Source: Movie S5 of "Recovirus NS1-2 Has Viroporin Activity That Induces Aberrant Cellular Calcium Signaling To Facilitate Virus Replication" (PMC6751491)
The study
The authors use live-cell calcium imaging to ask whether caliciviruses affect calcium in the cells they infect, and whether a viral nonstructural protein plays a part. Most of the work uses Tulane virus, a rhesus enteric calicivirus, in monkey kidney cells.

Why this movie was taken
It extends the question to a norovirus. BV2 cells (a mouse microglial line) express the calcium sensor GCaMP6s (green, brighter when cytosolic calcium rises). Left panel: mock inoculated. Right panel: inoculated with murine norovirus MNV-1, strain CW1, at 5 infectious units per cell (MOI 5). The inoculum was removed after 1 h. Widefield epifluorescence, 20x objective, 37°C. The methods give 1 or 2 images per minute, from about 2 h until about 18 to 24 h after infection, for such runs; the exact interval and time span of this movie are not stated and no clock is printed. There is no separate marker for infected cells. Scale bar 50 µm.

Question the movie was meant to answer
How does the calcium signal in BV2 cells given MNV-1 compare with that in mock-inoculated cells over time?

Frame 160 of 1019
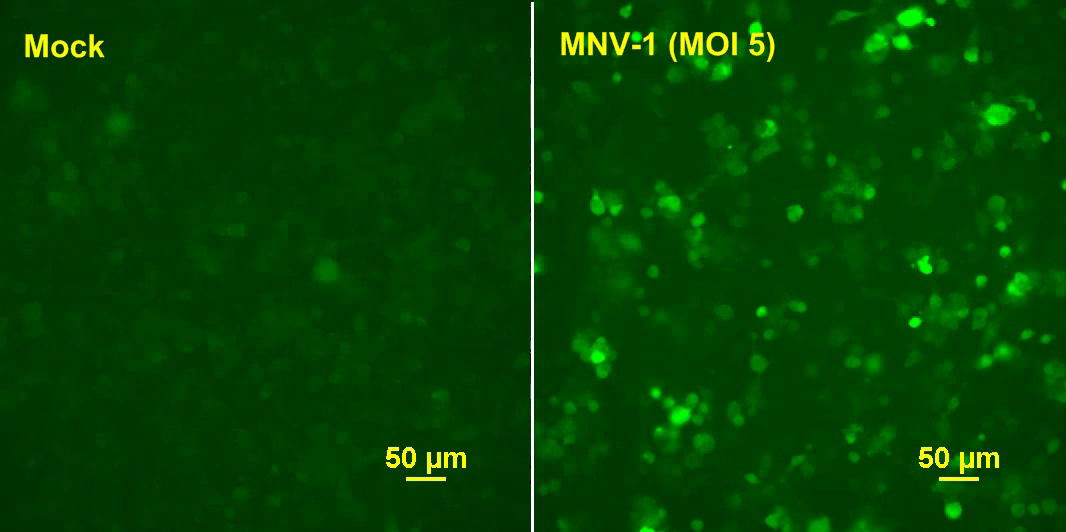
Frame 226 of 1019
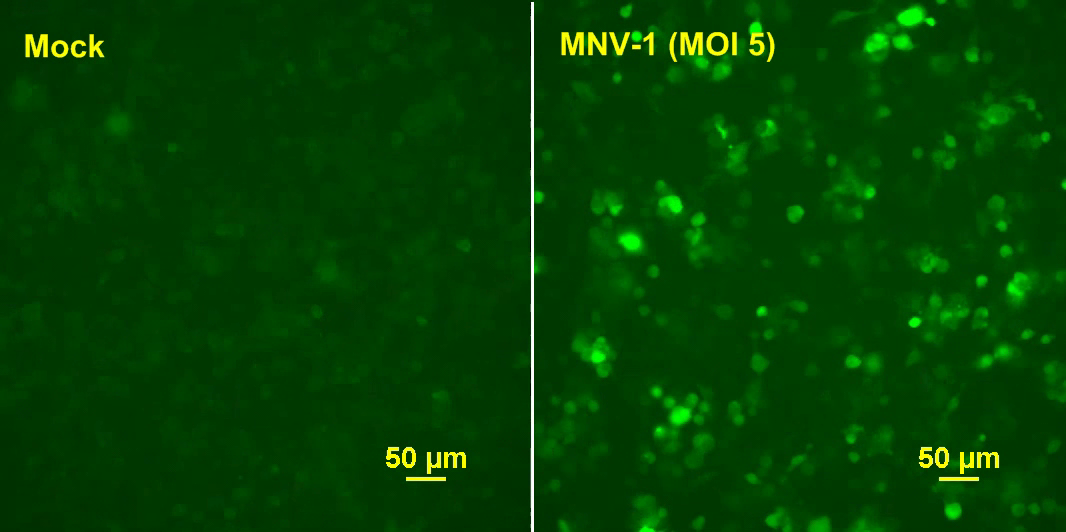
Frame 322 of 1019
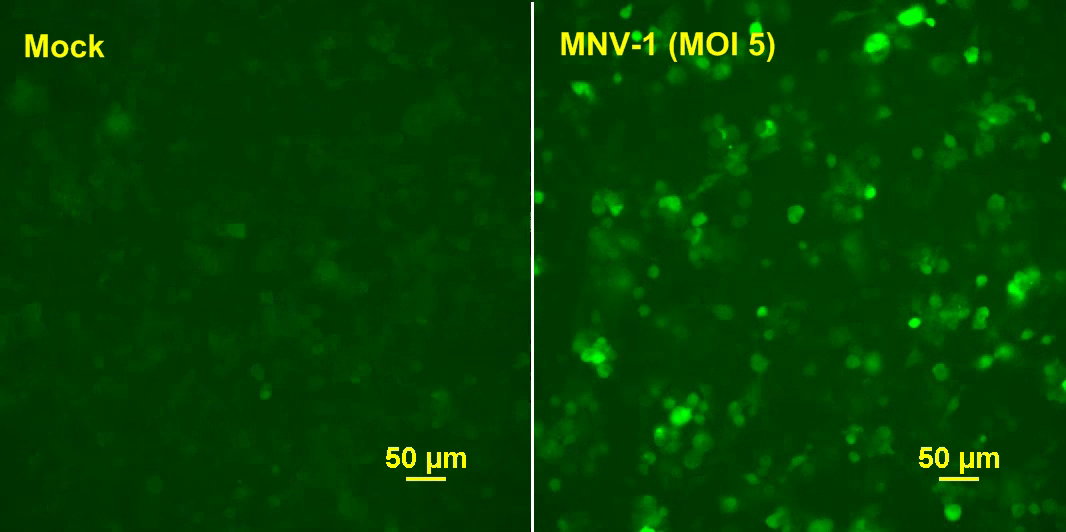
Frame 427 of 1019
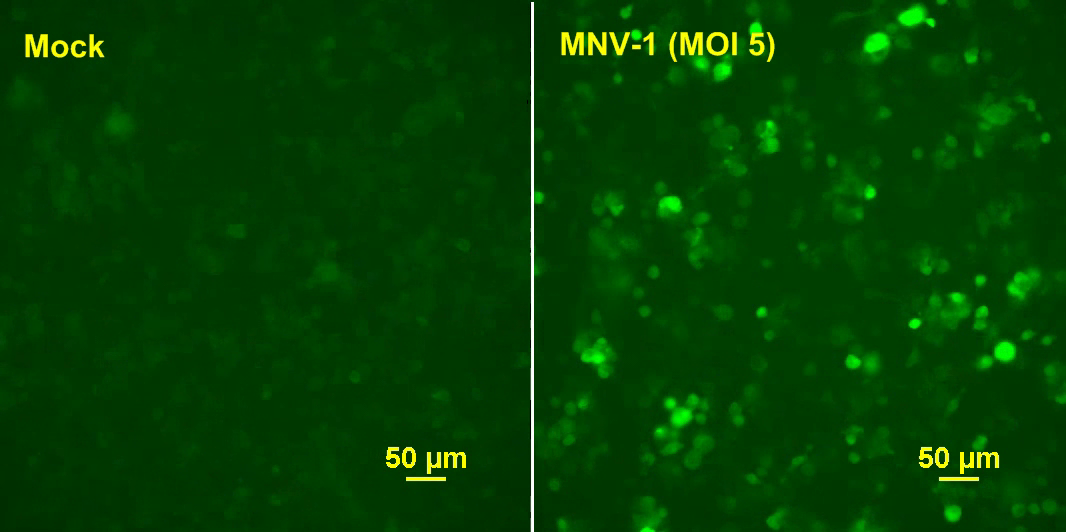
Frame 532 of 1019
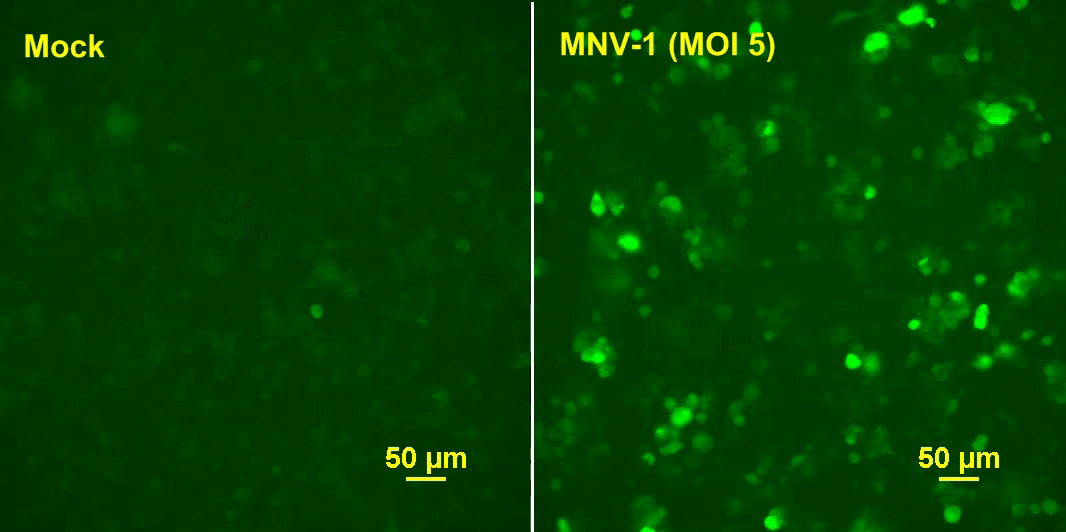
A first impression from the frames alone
Lasting high-calcium-like states accumulate one cell at a time in one neighbourhood. Frames: the right-edge clump brightens by about frame 146 and stays at least partly raised. The upper touching cell climbs from about 300, a cell at the top of the cluster is clearly brighter by 378 and stays so, and the lower touching cell holds almost continuously from about 941. Most cells elsewhere flare and recover. Inference: staggered failure of calcium clearance among neighbours could come from local virus spread, paracrine ATP, or contact with dying cells. Chance, stacking and rounding are alternatives. The notes treat these cells individually and do not test the spatial grouping.

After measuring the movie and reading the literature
Lasting bright cells occur across the whole field
Seventeen spots in a norovirus-treated microglial culture brightened and stayed brighter, but 13 of them lie away from the proposed neighbourhood, and its apparent grouping hangs on one flashing cell.

The first reader proposed that cells in one right-hand neighbourhood of the norovirus culture become lastingly bright one by one. The strongest fact against a special neighbourhood is a count: of 17 distinct lasting step-ups among 250 spots, 13 lie more than 75 µm from the touching pair, including the largest.

The individual descriptions are half right. The top cell flares, steps up near frame 357 and then stays bright and steady to the end. The upper touching cell climbs from about frame 300 to a near-saturated plateau. The lower touching cell is a repeated flasher whose final 45-frame hold is cut off by the movie's end. The right-edge clump fluctuates. That is two lasting, one undecided, one failed. A clear switch from flaring to a flat bright state occurs in only 2 of 17 step-ups.

Is the neighbourhood grouped? My checks cut both ways. Counting the lower cell, close pairs are commoner than chance even after correction for thresholds (p=0.006 to 0.013), and a search over all centres gives p=0.02 to 0.13 over all spots. Treating that one cell as not lasting removes the signal (corrected p=0.19 to 0.28). With every step-up included at the widest threshold, pairs are not significantly enriched (p=0.10 to 0.21). Neighbours do not switch closer in time, and switching does not follow a nearby loss. A propagating process needs these last two; both came out negative, though with few events.

Nothing here tests cause. There is no infection marker, death marker, ATP blockade or calcium-independent colour, and cells were not tracked. Dependence on virus is also unsettled: mock shows 1 of 400 spots with a detectable step against 10 of 250 comparable ones, assuming its eightfold dimness is gain alone, while relative scoring gives equal numbers. Tulane virus panels group in S1 but not in S3, and a BAPTA panel groups too.

The paper reports raised basal fluorescence and more spikes; Fig 7A plots only spike counts. The nearest paper opened describes a calcium rise before lysis in inhibitor-treated rotavirus-infected cells; MNV apoptosis and transient BV2 calcium waves are also known. What remains new is only the instance: lasting bright plateaus in scattered spots of one MNV-exposed BV2 field.

Commitment: scattered single-cell brightening with an apparent focus by chance, about 60% (inferred); local influence about 20%. Replicate fields run longer, with tracked cells, would decide.

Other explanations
1. Local influence: virus spread, ATP/ADP or contact (about 20%). For: the corrected grouping p when the lower cell counts; BV2 cells have ATP/ADP waves; S1 MOI 10 groups. Against: 13 of 17 elsewhere, no time order, no nearby-loss trigger. At MOI 5 most cells should be infected together (established Poisson logic).
2. Shared history, e.g. sister cells or similar sensor level in the touching pair, 13.6 µm apart (about 10%): untested; their onsets differ by hundreds of frames.
3. Rounding, stacking, focus or movement (about 10% as main cause; likely for some slow ramps). The top cell argues against it: abrupt step, flaring lost, no clear displacement. Cells were not tracked.
4. Display or compression artefact (<5%): clipping hides dynamics in the upper cell; the top plateau is below clipping.
5. Ordinary BV2 behaviour without virus, a separate question: mock carries 0.13 of the signal. At that gain 90% of injected steps >25 are recovered above 2.5, and mock has 1 of 400 (frame 979), versus 10 of 250 step-ups >25 with virus. Against: relative scoring gives equal counts, 25 of 400 and 25 of 250 (noise-dominated), and smaller steps are missed (64% recovered for >15). Gain equality is assumed, so virus dependence is not established.

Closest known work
Nearest opened: PMC6658527, rotavirus in GCaMP cells: discrete spikes, and cell death of infected, KB-R7943-treated cells marked by a rapid calcium rise, then lysis. Same: long single-cell imaging, terminal rise. Differs: virus, cell line, and no long bright plateau in the passages read. Left as new: only the MNV/BV2 instance of a lasting plateau, flare-then-flat in 2 of 17.
PMC10790754 (opened): rotavirus intercellular waves prime neighbours; LLC-MK2 lack P2Y1 and such waves. Transient, so not lasting steps; also argues against purinergic grouping in S1.
PMC5553643 (opened): ATP/ADP waves between BV2 cells, response falling over 100 µm. Transient, no virus.
PMC2753316 (opened): MNV-1 apoptosis in RAW264.7, shrinkage and break-up after 12 h. No calcium.
PMC12212872 (opened): MNV3 in BV2, cell death and egress; no calcium passage found.
PMC7891116 (abstract only): purinergic signalling by rotavirus.

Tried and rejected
Pair tests at nine thresholds, then threshold correction and a search over all centres, with and without the lower cell and clump: significant with the lower cell, not without. Time-distance test and nearby-loss trigger: nothing. Median nearest-neighbour distance was also short at threshold 50 (36.5 µm, p=0.003-0.005) but long at 25 (147.6 µm). Lasting losses show slight grouping among bright spots at 100 µm (p=0.04). A check returned no output and was redone. Relative mock scoring was rejected as noise-dominated, but is reported. Thumbnails of all 18 picks were viewed; picks are spots, not tracked cells. The tests can detect grouping: S1 MOI 10 and this field with the lower cell.

